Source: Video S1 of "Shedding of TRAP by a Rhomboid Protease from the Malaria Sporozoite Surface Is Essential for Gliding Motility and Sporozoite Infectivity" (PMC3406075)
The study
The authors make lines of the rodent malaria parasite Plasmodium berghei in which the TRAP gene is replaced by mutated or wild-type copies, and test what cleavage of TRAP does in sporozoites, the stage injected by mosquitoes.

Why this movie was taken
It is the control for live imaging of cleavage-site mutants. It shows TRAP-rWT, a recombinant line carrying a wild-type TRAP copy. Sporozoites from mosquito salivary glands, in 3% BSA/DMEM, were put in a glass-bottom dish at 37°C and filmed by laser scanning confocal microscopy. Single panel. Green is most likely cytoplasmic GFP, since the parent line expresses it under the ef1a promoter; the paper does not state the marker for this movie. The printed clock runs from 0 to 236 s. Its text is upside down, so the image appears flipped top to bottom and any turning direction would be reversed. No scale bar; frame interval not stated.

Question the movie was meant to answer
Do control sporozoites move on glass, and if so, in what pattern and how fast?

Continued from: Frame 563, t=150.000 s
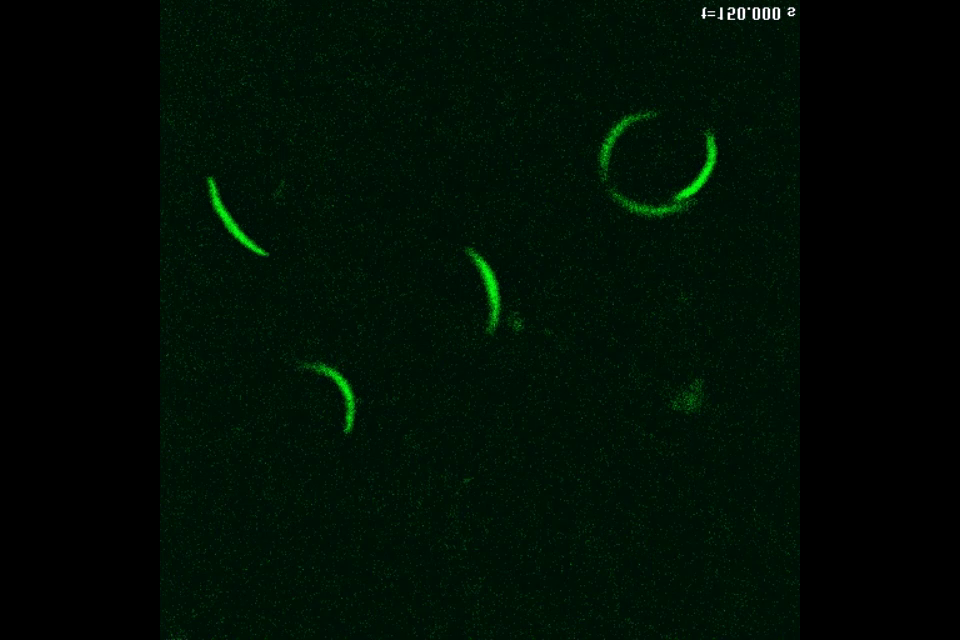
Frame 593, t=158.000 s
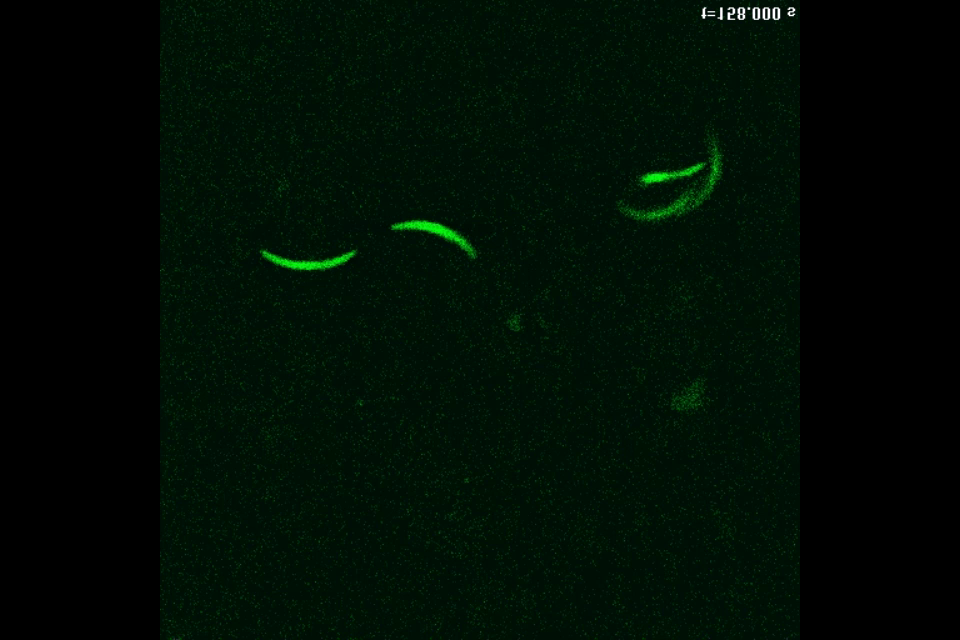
The left-hand sporozoite peels off the glass front first, supporting the idea that new grips at its front were failing. Its blur spreads backward while its rear still creeps about a third of a body length; only a faint haze remains at 156 s, and nothing in focus by 158 s. Motor force can apparently act through the remaining rear grips, but without new ones in front contact runs out. Occasional loss is therefore part of the wild-type baseline.

The upper-edge and central cells glide on without stopping, each covering one body length (about 1.2-1.5 µm/s at 10-12 µm per cell). They approach head-on while keeping the same turn, and do not yet touch.

In the cluster, the bright cell leaves the ring: between 152 and 154 s its rear swings inward, its other end staying near the rim, and its body looks straighter, probably because it is tilted. It then stays nearly in place. The crossing neighbour may have dislodged it, or its rear grips simply let go. The two dim cells keep to the ring; the leading one nearly stalls after 154 s, and the other closes up behind it.

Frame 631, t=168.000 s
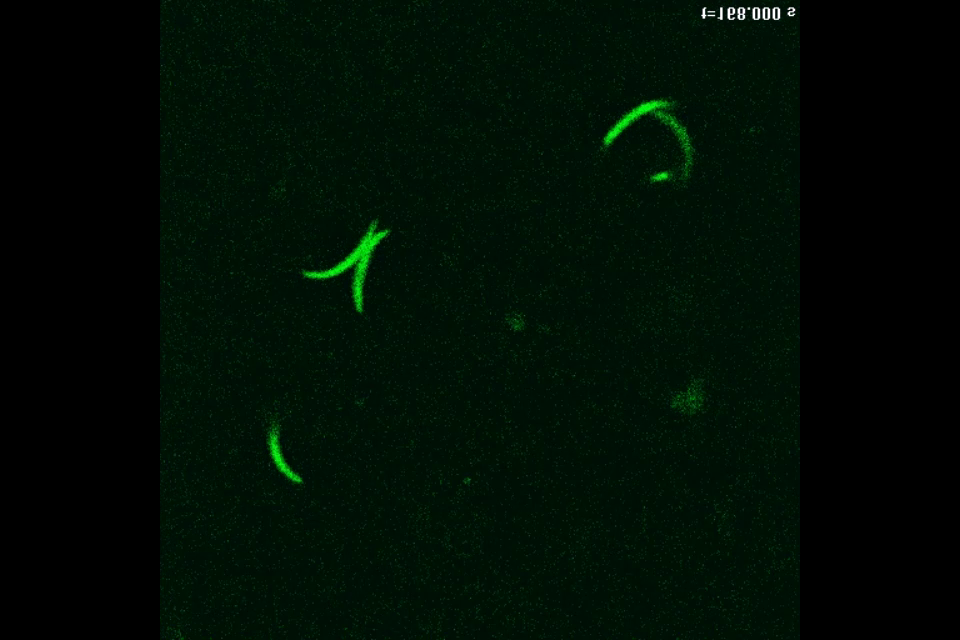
The upper-edge and central sporozoites meet head-on and cross without either one changing its turn, so contact slows gliding without redirecting it. Both creep as their tips meet, and the upper-edge cell's middle fades while its two ends stay sharp. Its body probably arches because the front is held while the rear keeps advancing. The middle regains focus by 164 s. The central cell then speeds up and slides across its neighbour, its front curving down toward the lower field, covering about one body length overall; the upper-edge cell, its front curving up, manages under half.

A sporozoite lands tip-first at lower left at 160 s, and contact spreads back along its body as the tip creeps forward. It may be the cell just lost, though the gap hides identity.

In the cluster, the bright cell that left the ring slides about half a length, then lifts until one tip stays fixed near the middle of the ring from 162 s, again a localised grip. The leading dim cell sweeps on about 1.3 lengths (roughly 1.3-1.6 µm/s at 10-12 µm per cell) and brightens, probably settling closer to the glass; the slower one follows.

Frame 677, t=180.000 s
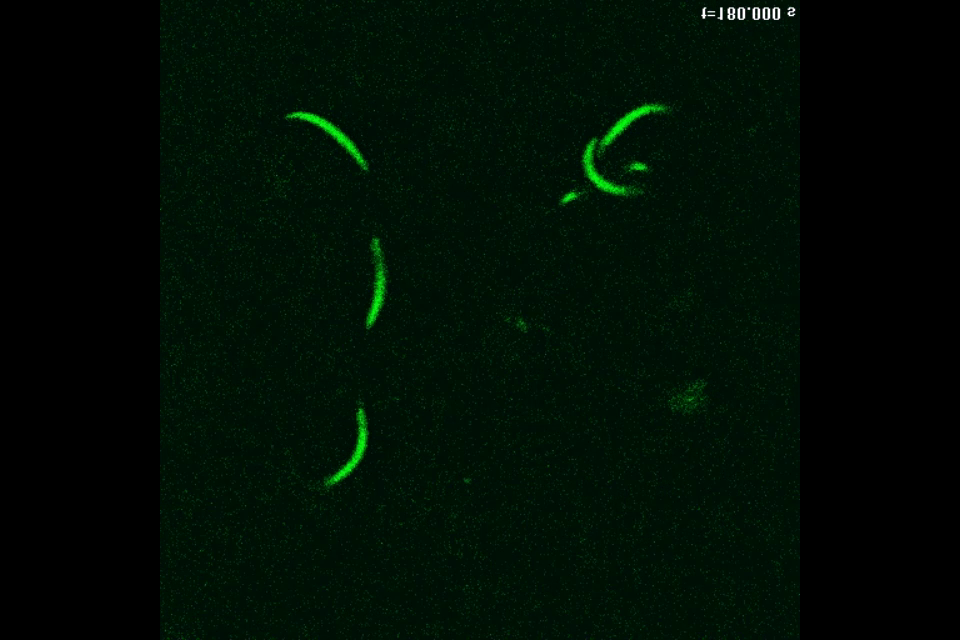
The central sporozoite gives the clearest support yet for rolling as the cause of reversed curvature. Keeping its turn through the crossing, it slides down past the upper-edge cell, then almost stops. At 178 s its middle lifts out of focus while both tips stay gripped; by 180 s the body lies down again in nearly the same place, bent the opposite way. The stiff crescent has probably flipped about the line between its tips, without unbending. Its next turn would be expected to reverse.

The upper-edge cell curves up and away in its unchanged turn, covering about 1.5 body lengths (1.2-1.5 µm/s at 10-12 µm per cell). The left-hand cell fades to a dim stub by 174 s, then lies nearly flat farther along its arc at 180 s, so a lingering grip probably rescued it.

In the cluster, the dim follower apparently slides past the outside of the stalled bright leader by 174 s, creeps until 178 s, then advances over half a length as if a grip let go. The overtaken cell stays put. The tip-held cell lays part of its body down at 172-174 s, then lifts again. A short body in focus outside the ring at 180 s, within one cell length of that tip, may be the same cell's other end or a new arrival.

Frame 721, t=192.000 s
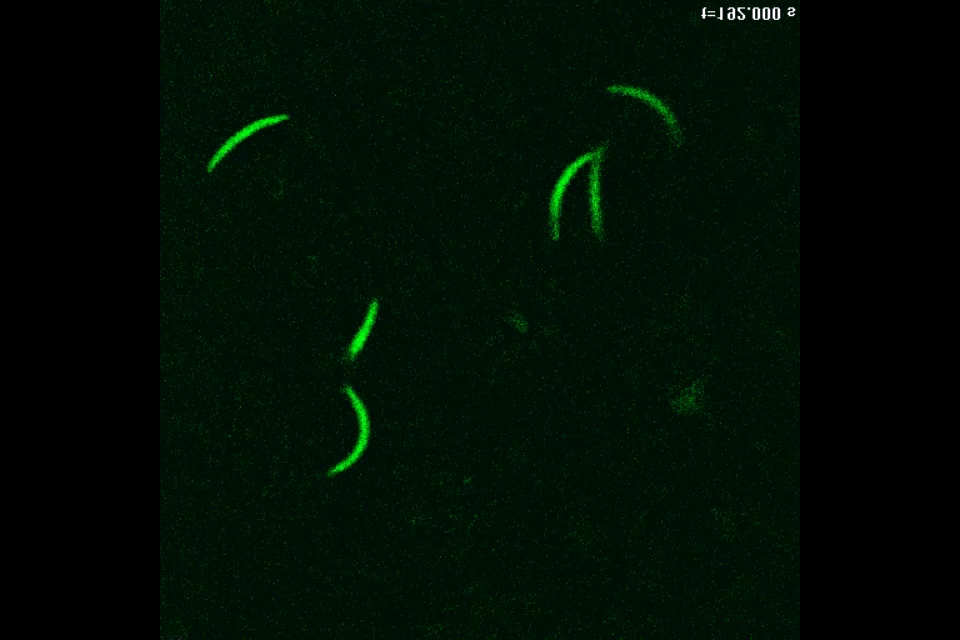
The sporozoites show that one cell can grip the glass at both ends while its middle arches clear. In the cluster, the inner tip-held spot and the short body outside the ring join into one continuous sporozoite by 184 s. Its middle lifts again by 186 s, then by 192 s most of the body lies flat as a crescent about half a length farther on, so paired end grips can precede renewed gliding.

The ring leader sweeps a little over half a circle, about 1.7 body lengths (roughly 1.4-1.7 µm/s at 10-12 µm per cell). The cell it overtook barely moves until 186 s, then leaves the ring looking straighter, probably tilted.

The flipped central cell mostly stalls until 186 s, then its heading swings toward its new bend, as rolling predicts. Its rear gains more than its front and the visible body shortens, so its front is probably lifting. The left-hand cell stays put, bringing its front into focus only by 192 s. The upper-edge cell keeps its original turn for one length, slowing before a final surge.

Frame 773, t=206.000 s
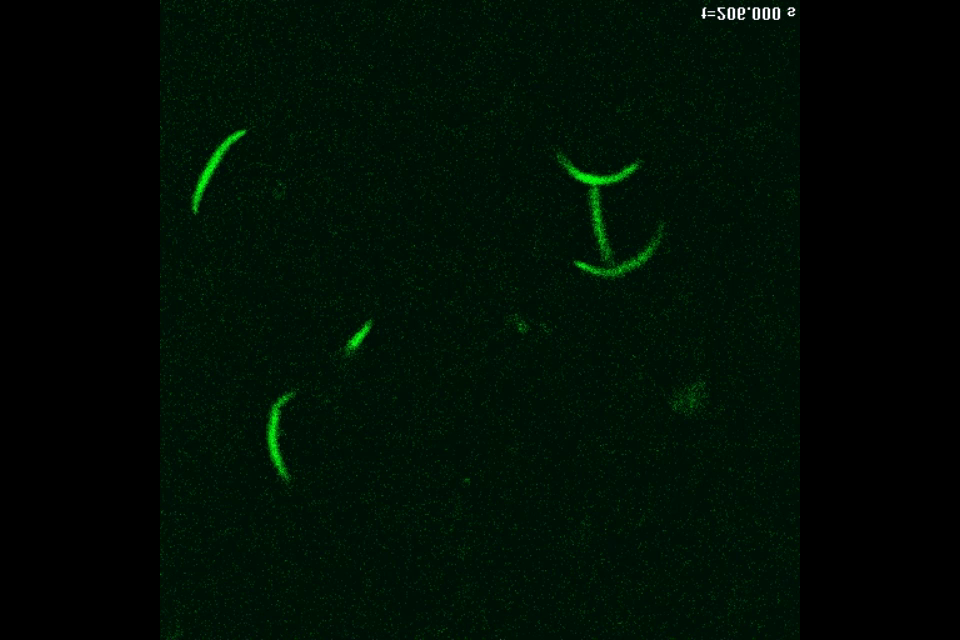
Productive gliding here depends on how the cell lies on the glass, yet lying flat does not guarantee it. In the cluster, two sporozoites with crescents largely in focus keep circling. One, the cell that had arched on both ends, moves off at once and covers about 1.3 body lengths, slowing after 200 s. The other, the former ring leader, moves at about 1 µm/s until 200 s, then sweeps half a length in 2 s (roughly 2.5-3 µm/s at 10-12 µm per cell), totalling nearly two. The evenly dim, straight-looking cell that had been overtaken slides only about a quarter length along its own axis, probably because its curved body stands on edge with few grips. Both neighbours reach its ends without visibly dislodging it.

The left-hand cell, its front now down, covers about 1.5 lengths. The upper-edge cell jumps forward by 194 s, then barely creeps despite being sharp throughout, perhaps held by slowly releasing adhesions. The central cell's rear creeps while its visible body shortens further, so its front is probably still lifting.

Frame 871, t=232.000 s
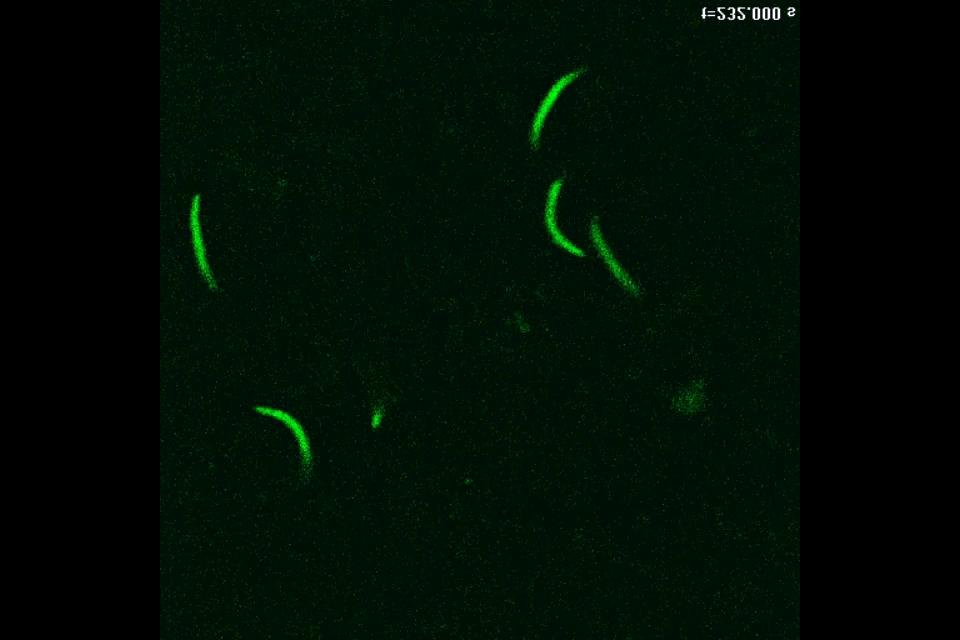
Sporozoites can lift part of the body and still keep their turn, so arching does not always lead to a roll. In the cluster, both bright crescents circle the same way and cover about 2.5-3 body lengths in 26 s (roughly 1-1.3 µm/s at 10-12 µm per cell). At 222 s the upper one grips at both ends with its middle faded, then flattens and continues its turn. The straight-looking cell creeps steadily by under half a length while its neighbours pass, consistent with few grips.

The left-hand cell dims, brightens at its front, then shrinks to a faint stub near its former rear by 222 s. The crescent that reappears there, turning as before, is probably the same cell, rescued by a rear grip.

The flipped central cell detaches by 214 s, supporting front lift-off; it never ran far on its reversed bend. A tip seen from 230 s about one length away may be its return. The upper-edge cell, now near the left edge, covers almost one length, fastest after 222 s, as if holding adhesions released.

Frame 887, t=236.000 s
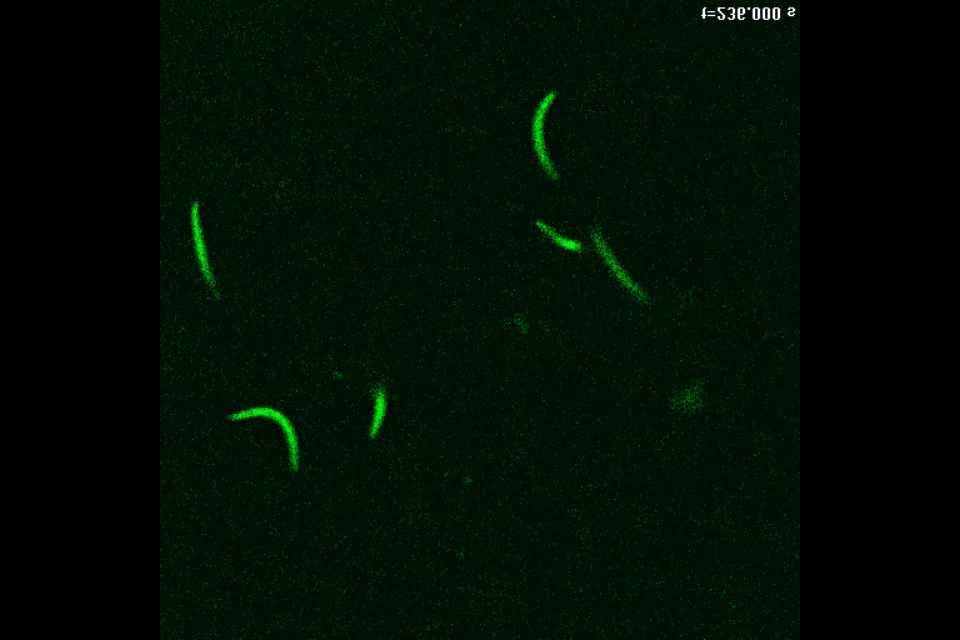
The cells end the film still switching between gripping, gliding and lifting. In the cluster, the upper sporozoite keeps its turn for about 0.4 body length in 4 s (roughly 1-1.2 µm/s at 10-12 µm per cell). The lower one holds its front beside the straight-looking cell while its rear advances and its visible body shortens by nearly half. Its front is probably tilting upward, perhaps obstructed there, while rear grips still transmit motor force.

The tip seen at 232 s brings about half a body into focus by 234 s, confirming a tip-first landing, though not its identity as the central cell. The lower-left sporozoite settles its faded rear and glides on a short way; the upper-edge cell, nearest the left edge, only creeps.

Overall, wild-type controls mostly circle in one direction at about 1-2 µm/s when running, with bursts, stalls and detachments. TRAP itself is not visible, so linking these pauses to its cleavage requires the mutants.

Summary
Sporozoites glide with curved, microtubule-stiffened bodies. In other work, actin-myosin motors pull surface adhesins such as TRAP rearward. Here each cell's bend set its path, while gripping and releasing probably set its pace.

From 0 to 48 s several cells circled, others were held by one tip, and some detached. The central cell crept early, then ran through about two-thirds of a circle from 66 to 96 s (3.6 body lengths). Clustered cells circled at unequal speeds, and three shared one ring at 142-150 s. The upper-edge cell reversed its bend, then returned to its neighbours' turn after tilting (118-136 s). The left-hand cell peeled off front first at 150-158 s. The upper-edge and central cells met head-on and crossed without changing turn (158-172 s); the central cell then flipped its bend by 180 s, stalled and lifted off by 214 s. From 180 to 236 s gliding continued, with bodies arching over end grips, stalling, lifting and reattaching tip-first. Cells held by one tip resemble the "waving" described elsewhere (PMC8557484). Most long runs kept one turning direction, but cell identity is uncertain wherever cells lifted or overlapped.

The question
Yes, control sporozoites move on glass, mostly along near-circular paths in one shared direction, with a few sustained or temporary opposite turns. The movie answers movement and pattern clearly: the 66-96 s run of the central cell and the cluster at 142-150 s show it best, while the stills at 0, 96, 136, 180 and 236 s show displacement.

Speed is answered only partly. Running cells covered about 1-2 µm/s, with bursts near 3 µm/s and near-stalls, but this assumes 10-12 µm cells because there is no scale bar. Salivary-gland controls elsewhere averaged about 1.5 µm/s (PMC7351488). In the study's two mutant films, the two cells in each typically advanced about a tenth as far per 2 s step, but that is too few to generalise. The shared turn is anticlockwise as displayed, and the flipped image probably reverses it. One field gives no population percentages, and the role of cleavage needs the mutants.

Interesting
1. Turn reversal by rolling. At 178-180 s the central cell lifted its middle between gripped tips and lay down bent the opposite way; the upper-edge cell and a dim glider also reversed their bends. Reversed runs were short, ending in lifting, rolling back or leaving view, whereas the central cell kept the usual turn for about 150 s. Adhesion may favour one face of the cell. I am fairly confident it rolled, less so about the face preference. Fast three-dimensional imaging with a marker on one side of the cell would test it.

2. Contact lost at the front, with the rear as a safety hold. Front-first peeling (150-158 s) and apparent rescue from a rear stub (about 222 s) suggest that failed new grips end gliding unless old ones persist. Other work proposes that TREP strengthens front adhesions and TRAP rear ones (PMC8557484). Confidence is moderate, since identity has gaps. Reflection interference imaging of contact sites in controls and cleavage mutants would test it.

3. Path and pace look separable. Ring-sharing cells moved at about twofold different speeds on one radius (142-150 s), and the central cell retraced almost the same circle, about 0.8 body length in radius, while its pace varied more than tenfold. Its pauses did not correlate with the left-hand cell's (100-152 s). Curvature may set radius, adhesion turnover speed. Confidence is moderate; tracking radius against speed while lowering actin turnover or substrate adhesiveness would test it.

